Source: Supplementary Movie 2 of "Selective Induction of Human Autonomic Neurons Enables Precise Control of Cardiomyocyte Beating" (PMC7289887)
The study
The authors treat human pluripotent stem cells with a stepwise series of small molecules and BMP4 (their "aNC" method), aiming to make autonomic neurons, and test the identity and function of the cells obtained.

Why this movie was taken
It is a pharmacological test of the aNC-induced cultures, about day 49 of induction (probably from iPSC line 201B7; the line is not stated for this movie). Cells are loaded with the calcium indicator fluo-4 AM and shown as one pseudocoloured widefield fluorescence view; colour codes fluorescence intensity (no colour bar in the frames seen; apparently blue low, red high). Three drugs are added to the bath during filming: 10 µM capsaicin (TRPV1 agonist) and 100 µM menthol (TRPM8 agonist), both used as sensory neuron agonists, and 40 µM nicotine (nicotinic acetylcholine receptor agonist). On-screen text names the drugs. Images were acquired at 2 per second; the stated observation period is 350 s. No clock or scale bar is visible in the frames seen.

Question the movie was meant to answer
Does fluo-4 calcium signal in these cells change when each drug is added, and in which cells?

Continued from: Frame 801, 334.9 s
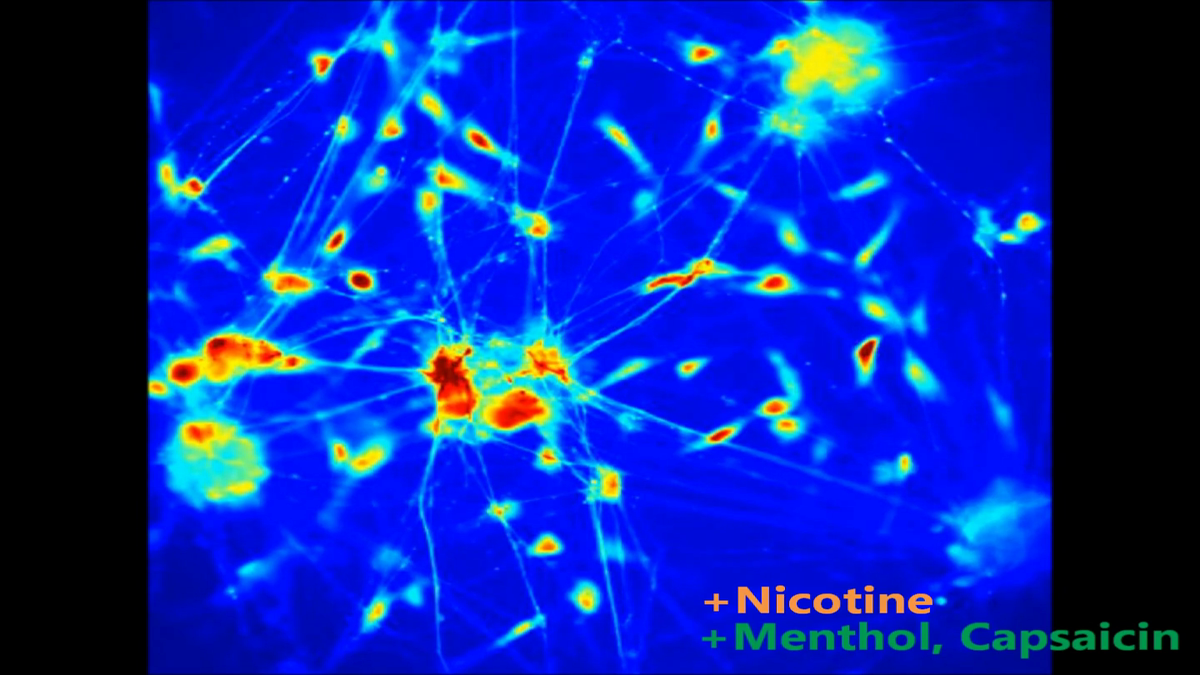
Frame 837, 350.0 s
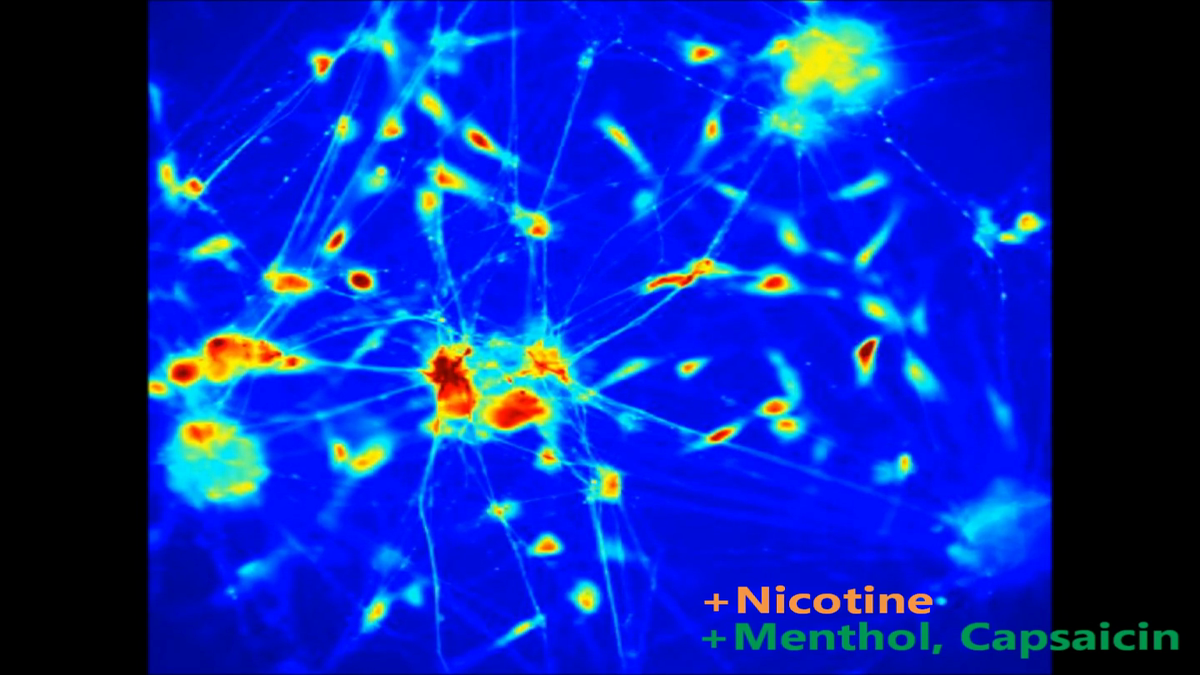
Neurons in the clumps and most neurites keep raised calcium to the end of the recording, about 150 s after nicotine was named. The central and upper clumps nearly hold their levels for these 15 s, while the left clumps continue a slight easing, so extrusion is gaining slowly on entry. The small cell on the fibre near the top stays dim. The fibre from the upper clump to the right edge is now a row of bright beads with dim gaps, while thicker bundles around the central clump stay continuous. The scattered spindle cells are nearly flat.

The movie therefore ends with one large shared response, in clumps and neurites after nicotine, which fits functional nicotinic receptors in networked neurons. Menthol and capsaicin gave only scattered rises like the baseline. The same two drugs did make a cluster of cells respond in the paper's cNC culture, so the agonists could work, although that is a different culture. Without an antagonist, a washout or a vehicle addition here, the receptor assignment remains an inference, as does the scarcity of TRPV1 and TRPM8. Synaptic spread may also have recruited neurons that lack nicotinic receptors of their own.

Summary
This culture behaves as two populations. Scattered, mostly spindle-shaped cells raise and lower calcium independently over tens of seconds, probably through store release and refilling or bursts of firing. Many climbed by 44 s, before any drug was named. After menthol and capsaicin were named (about 49 s), these staggered swings did not increase; they became gradually rarer until about 200 s, while the large clumps stayed mostly level.

Nicotine was named at about 200.5 s. Two left clumps flashed near 203.5 s and decayed over about 10 s. Long neurites then lit up from about 214 s, and the clumps climbed steeply by 231 s. Nicotinic receptors probably depolarised the neurons, opening voltage-gated calcium channels, perhaps with synaptic recruitment. Most spindle cells did not join, so they are probably non-neuronal or lack working receptors. The lower right clump and the right of the central clump began to ease from about 245 s and the upper clump from about 264 s, while the left clumps climbed until about 310 s. Most clumps and neurites stayed well above their earlier level to 350 s.

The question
Partly answered. Calcium rises in clumps, their neurites and a few cells along fibres after nicotine: compare 201.0 s with 223.6, 267.9 and 350.0 s. Most scattered cells do not follow. Menthol and capsaicin, named together, produce no shared onset (59.4 to 201.0 s). In the paper's companion movie of a cNC culture, the same drugs make a cluster of cells brighten about 10 to 20 s after the label, so they can work, but that is a different culture, and spontaneous swings here could hide a few responders. The nicotine response is clear as a change in signal. Its lag of 10 s or more resembles that delay in the cNC culture and is probably mixing. Its assignment to nicotinic receptors is an inference, because nicotine seems to have been added on top of the other drugs, and there is no vehicle, antagonist or washout.

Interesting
1. The fibre from the upper clump to the right edge looks smooth to about 270 s and becomes beaded from about 280 s to the end, as stretches between bright spots dim. The beads could be varicosities that hold calcium while the axon between them clears it, or swelling from prolonged calcium load. I am sure of the beading and unsure of its cause. A membrane dye with synaptic vesicle staining, and a nicotine washout, would help separate them.

2. Traced neurites reached half of their rise near 223 s, a few seconds before the clumps (about 225 to 229 s). Axonal receptors might respond first, or drug may penetrate clumps slowly; thin fibres may also simply reveal small rises sooner. Confidence in the cause is low. Local nicotine puffs on axons or clumps, with tetrodotoxin, would test this.

3. Slow rises in single cells were frequent in the first 50 s and rare by 150 to 200 s, so they waned before nicotine. The start of illumination or handling may have stirred the cells, which then settled, or stores ran down; menthol may have damped them. The decline is clear; its cause is not. Staining the imaged cells for neuronal and glial markers, blocking store release, and a long drug-free recording would test it.

